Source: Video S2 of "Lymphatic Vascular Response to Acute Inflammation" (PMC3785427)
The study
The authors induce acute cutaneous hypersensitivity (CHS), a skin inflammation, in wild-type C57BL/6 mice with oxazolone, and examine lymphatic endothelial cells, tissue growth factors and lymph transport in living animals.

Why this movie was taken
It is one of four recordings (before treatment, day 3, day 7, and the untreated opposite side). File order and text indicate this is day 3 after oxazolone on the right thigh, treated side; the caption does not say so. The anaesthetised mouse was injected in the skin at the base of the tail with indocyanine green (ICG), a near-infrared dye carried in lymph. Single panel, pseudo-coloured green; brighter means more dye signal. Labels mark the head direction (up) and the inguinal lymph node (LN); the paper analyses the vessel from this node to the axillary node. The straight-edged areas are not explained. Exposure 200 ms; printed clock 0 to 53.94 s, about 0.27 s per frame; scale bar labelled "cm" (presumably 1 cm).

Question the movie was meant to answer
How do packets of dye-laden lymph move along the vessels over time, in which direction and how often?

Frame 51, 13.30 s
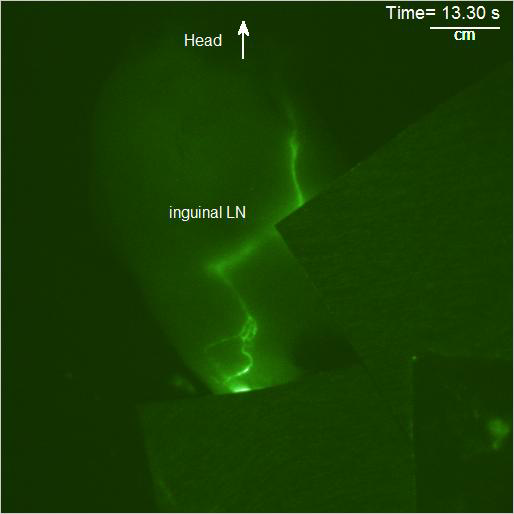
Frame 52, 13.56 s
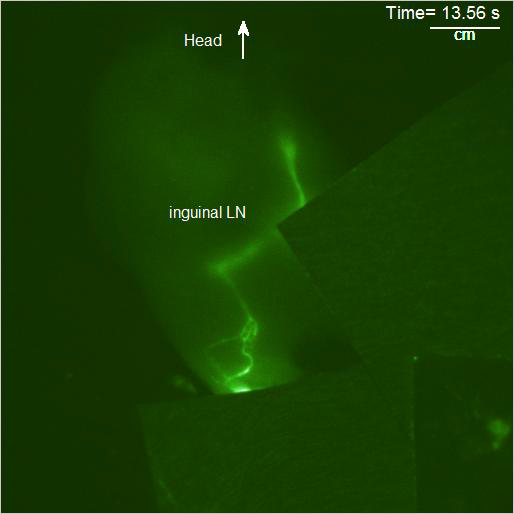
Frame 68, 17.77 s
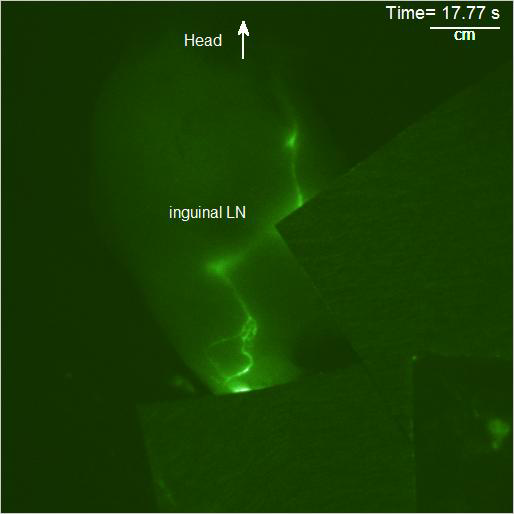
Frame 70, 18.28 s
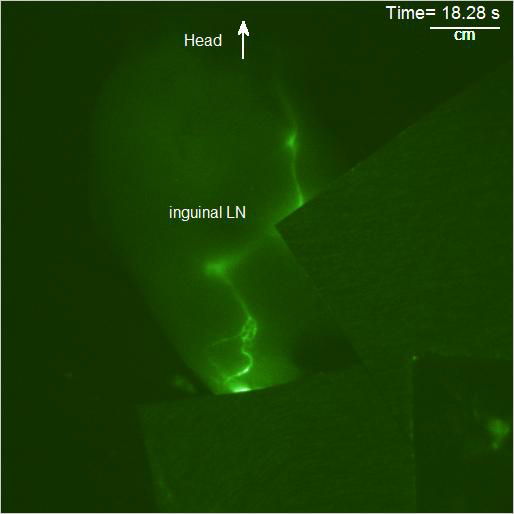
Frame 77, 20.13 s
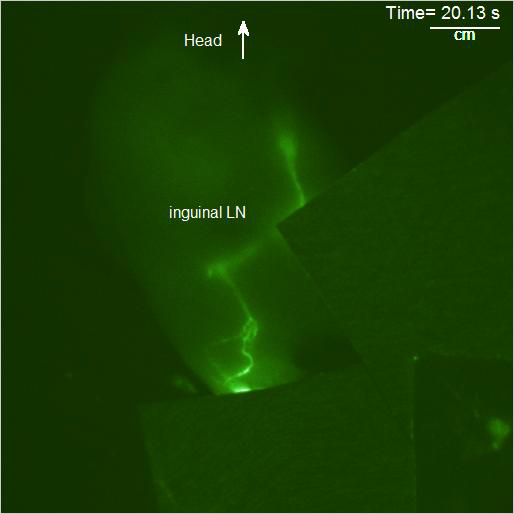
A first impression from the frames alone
Contraction waves on both sides of the node run toward the node, so the outflow vessel's wave travels against the lymph it ejects. Seen: in flank strokes 1 and 4 (from about 7.3 and 32.7 s) the segment narrows first just below the spot and its node end stays bright longest, while the spot and the stretch beyond it gain dye. The collector empties from the mesh headward to the bend (2-6.5 s and 46-49.5 s). Established: contraction waves in isolated collectors can run against the flow while valves keep output one-way. Inference: the pacemaker sites of both vessels lie at their ends farthest from the node, and the flank pacemaker may sit at the valve region. This arrangement around a node in a living, probably inflamed animal is not mentioned in the background. Strokes 2 and 5 are less clear because the upper and middle parts narrow almost together.

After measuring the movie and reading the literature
Outflow lymph vessel often squeezes backward toward node
In one recording of a mouse with inflamed skin, three of six squeezes of the lymph vessel leaving the groin node clearly ran back toward the node (a fourth weakly) while dye was pushed the other way; whether dye then leaks back, as the authors reported, could not be settled here.

Limits first: no wall, calcium or pressure is visible, so contraction, valve and pacemaker are inferences, and my unselected test for reflux was not specific.

Lymph vessels pump by squeezing. Does the squeeze run toward the inguinal node on both sides, so that on the outflow side it runs against the lymph it ejects?

On the outflow side, in part. With breathing frames removed, dimming of the flank vessel begins just below the fixed bright spot and reaches the node end one to two seconds later in strokes 1, 3 and 4 of six, under every kymograph width and breathing mask tried. Stroke 2 leans the same way but touches zero in four of six settings. Stroke 5 is simultaneous and stroke 6 has no single direction. As the segment dims, dye beyond the spot rises in five of five strokes measured, though the budget does not close. So a backward-travelling squeeze can accompany forward ejection.

What follows is less certain. The stretch beyond the spot empties while the lower segment refills from the spot end. This looks like reflux. But over all emptying frames the exchange is not significant (p=0.14; 0.054 near the spot), and the untreated recording gives the same ratio. Neighbouring segments filling in turn would look similar. I put reflux at about 55%.

On the inflow side, two collector events run headward toward the node, but a third starts beyond the bend and pushes dye back into it. Fixed pacemakers at both far ends are not supported.

The other movies do not repeat the pattern. Before treatment, five of six lower-flank waves run away from the node; day 7 is mostly unclear; the opposite side is mostly away from the node with one clear toward-node wave. With one recording each, a link to inflammation is untested.

The paper already describes this movie as showing consistent reflux, with forward and backward arrows in Figure 5B and two day-3 animals in Figure S2; Figure 4 has no timing. In the passages read it does not separate backward-moving dye from backward-conducted contraction. That separation is what is added: reflux alone does not explain a backward front of dye loss while dye beyond it rises.

Backward conduction is ordinary: in healthy mouse popliteal collectors 92.6% of contractions start downstream, and pressure sets direction in isolated rat vessels. What is left is a new site in one recording. Several animals with wall diameter and valve imaging would decide.

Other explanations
1) Passive reflux only, no backward-conducted contraction (the authors' wording). For: refill from the spot end. Against: the first backward front is dye LOSS while dye beyond the spot rises. About 12%.
2) Contraction order followed by relaxation order, competent valves (the reader's view). For: refill follows dimming in order; neighbouring segments alternate just as strongly in S1, as normal antiphase filling would. Against: refill front is slower than dimming in strokes 1-4, though uneven filling could do that too. About 40% as an alternative to reflux.
3) Breathing or defocus. Against: slopes survive wider masking; delays are 4-7 frames. Under 3%.
4) Overlapping vessels or a branch at the spot. Not excluded; about 10%.

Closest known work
Nearest: PMC7600536 (opened, results read): healthy mouse afferent popliteal collectors in vivo, 92.6% of contractions start downstream; 7-8 mm/s shown ex vivo. Same: conduction against flow in a living mouse. Differs: afferent vessel, whose downstream end lies NEAR its node; diameter tracked. Left as new: such waves in three of six strokes of one efferent inguinal vessel, in a recording published as reflux.
PMC3785427 (opened): same movie; backward dye movement, not backward conduction.
PMC12148206 (opened): isolated rat vessels biased retrograde; inflow pressure favours antegrade and outflow pressure retrograde; cites in vivo 93% and 50:50.
PMC4785392 (opened): near-infrared imaging of this flank vessel with valve motion; passages read give no conduction direction.
PMC4149501 (opened): retrograde flow after node removal, not contraction conduction.

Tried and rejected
Width tracking: unresolved. Counting stroke 2 as clear: dropped after a check. Reflux as shown by matched dye: dropped, since unselected frames are not significant (p=0.14, 0.054) and S1 gives the same ratio; the hand-chosen windows of a check were selective. Automatic collector detection missed the second headward event, so its window was set by hand. Reader's 'both sides run toward the node': collector 2 of 3. One-way output: neither shown nor excluded. S3 and much of S4 gave inconclusive directions. Searches found no paper on inflammation reversing contraction direction; they match titles and abstracts only.

